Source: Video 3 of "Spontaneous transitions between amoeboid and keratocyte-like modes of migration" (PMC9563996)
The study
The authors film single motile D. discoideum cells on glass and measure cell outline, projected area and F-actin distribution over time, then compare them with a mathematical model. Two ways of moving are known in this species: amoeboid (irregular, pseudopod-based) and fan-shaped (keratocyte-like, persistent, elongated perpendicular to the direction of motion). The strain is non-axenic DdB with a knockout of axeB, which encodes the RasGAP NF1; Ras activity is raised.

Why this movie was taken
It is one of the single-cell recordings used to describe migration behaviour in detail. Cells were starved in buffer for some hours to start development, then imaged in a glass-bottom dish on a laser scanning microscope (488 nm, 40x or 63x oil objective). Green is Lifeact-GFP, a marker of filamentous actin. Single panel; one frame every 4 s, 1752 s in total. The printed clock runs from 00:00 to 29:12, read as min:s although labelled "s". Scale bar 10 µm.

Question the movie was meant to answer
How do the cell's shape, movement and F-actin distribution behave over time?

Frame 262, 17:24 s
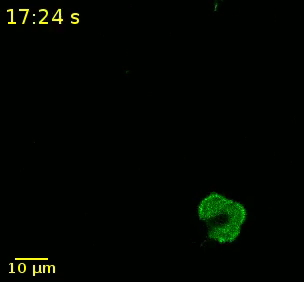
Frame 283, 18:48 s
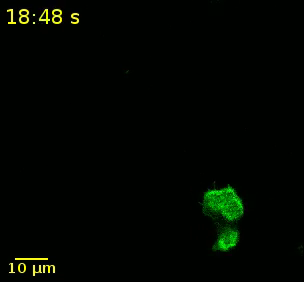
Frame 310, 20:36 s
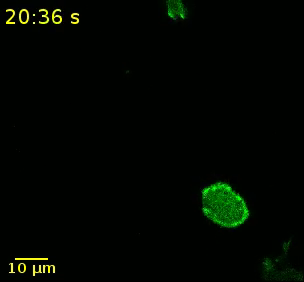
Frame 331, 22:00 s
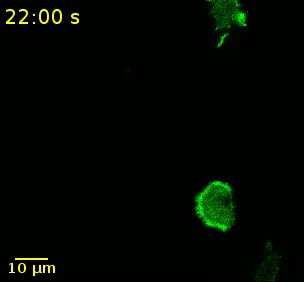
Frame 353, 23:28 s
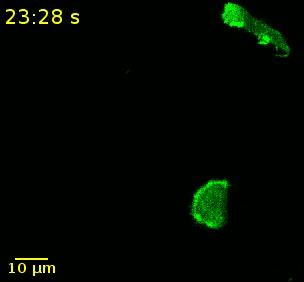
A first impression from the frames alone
The new rear forms on rim that was already lit, while the last gap to close becomes part of the front. At 19:08 the rim covers the convex upper and right-hand border, with the gap on the concave side. At 20:00–20:36 the remaining gap faces left, and the rim is closed by 20:48. F-actin is then lost at 21:20–21:40 on the opposite side, which had carried rim since at least 19:08. The newly closed side carries the crescent from 22:00. This is the reverse of the expectation in the notes that the gap would be the rear. Inference: each rim segment may have a finite lifetime, so the oldest part burns out first and rim age sets polarity. That would let a symmetric ring polarise without an external cue. One event, and cell rotation is not excluded.

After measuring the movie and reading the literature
A filled actin sheet reopens on one side
In one crawling amoeba, a sheet of actin filled the underside, its last notch closing on the left, and about 40 seconds later it opened on the right, which became the rear; but the right was not simply the oldest part, the same arrangement appeared in only 2 of 4 events, and one-sided opening of such sheets is already described in this species.

A Dictyostelium cell lacking the Ras brake NF1 stops crawling by pseudopods when a sheet of F-actin spreads over its underside. The first reader saw that the last gap in the bright border later faced forward, that the rear opened on border lit long before, and proposed that each stretch burns out with age.

Two tests went against a rule. The age rule fails in this cell and finds no convincing correlation in any of 4 events. The simpler rule, that the rear opens away from the last gap, holds in 2 of 4.

The sequence itself is real in this one cell. The lower-left gap lights at frames 294-303 and a left notch closes at 310-313. At 320-327 the right border goes dark, a dark bay enters, and the border has retracted 3.6 µm by frame 330. The outline turns by no more than 6 degrees, and the test recovers imposed rotations to within 7 degrees. The steady left band argues against bleaching or global focus change. Flow of the rim within a fixed outline remains possible.

On age: border at 0-20 degrees lit at about frame 251 and went out at 322; the equally old top lasted to at least 375; the lower right, lit only at 282-289, went out at 321-327. Lifetimes run from about 35 to over 120 frames.

What precedes the loss is a 1.8 µm advance of the left edge from frame 310, partly notch filling, and a peak in cell area at 317-320. But the right had dimmed slowly since frame 296, so order and cause are not established. I infer that a sheet filling the cell flips on one side to the tail state. The choice of side is untested and could be chance. No PTEN, PIP3 or myosin label is present, and a limit on wave area exists in the authors' model but was not tested.

Elsewhere, Video 1 cell B resembles the main cell but never ran as a fan; Video 1 cell A and Video 2 open near the last-lit side. In the simulation the remaining gap stays the rear.

Figure 4B,C plots this interval but Figure 4A skips it, and the text does not discuss the side of reopening. PMC3199247 already reports sheets that reach the whole border and then open as a horseshoe, roughly opposite the previous opening, in cells recovering from latrunculin. What remains is a single further example, ending in a fan, and no new rule.

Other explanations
1. Rim age / fixed lifetime (first reader), about 5%.
For: 0-30 deg is among the oldest rim (lit about fr 251, out 322-326); the right band dims gradually; correlations in the main cell are weakly positive (0.16-0.27), Video 1 cell B 0.25 to 0.40.
Against: equally old rim at 60-140 deg (lit 252-253) lasts to at least 375 and 260-290 deg (lit 258) to at least 393; rim lit at 282-289 goes out at 321-327. Lifetimes about 35 to over 120 frames. Circular-shift fraction 0.11-0.36. Video 1 cell A 0.16 to -0.25, Video 2 0.07 to -0.52.

2. Side set by the last gap (opposite it), about 10%. For: main cell and Video 1 cell B. Against: Video 1 cell A and Video 2.

3. Random side, or local features not measured (shape, adhesion, myosin), about 70% for the choice of side. It is compatible with rather than rival to the best explanation of the event.

4. Rotation of the outline, below 3%. Rim flow inside a fixed outline is not excluded, about 5%.

5. Local detachment or focus change at the right, about 5%: followed by real border retraction.

6. Bleaching or display, below 1%.

7. A neighbour's signal: cells are seen at lower right from about fr 304; not tested, about 5%.

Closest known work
PMC3199247 (opened), nearest. Same: actin wave covers the attached surface to the perimeter, then actin drops on one side, a horseshoe forms where PTEN enters, and each entry is roughly opposite the previous one. Differs: cells recovering from latrunculin, PTEN labelled, repeated cycles, no lasting fan. Left as new here: one unlabelled-for-PTEN example in an NF1-null cell that ends as a fan.

PMC6799977 (opened) and PMC8666840 (opened): travelling waves, fan and oscillatory modes; the passages read give no rule for which side of a closed sheet opens.

Not opened, search abstracts only: PMC2851664, PMC12380181, PMC6432713, PMC5863766.

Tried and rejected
Fixed rim lifetime: rejected. Last-gap-opposite rule: 2 of 4 events, separations main 130-137, Video 1 cell A 5-42, cell B 135-179, Video 2 0-20 deg, for 4-9 of 36 sectors per group; sector clustering is poor in some (R 0.50-0.69 in Video 2, 0.59-0.74 in parts of Video 1), and thresholds change the rank correlations from -0.52 to 0.40. Only one threshold was used for separations. Rotation: rejected for the outline, now with a working positive control. Drift and duplicate frames: none. Simulation by eye only. The kymograph method does detect the plainly visible gap and reopening of the main movie.

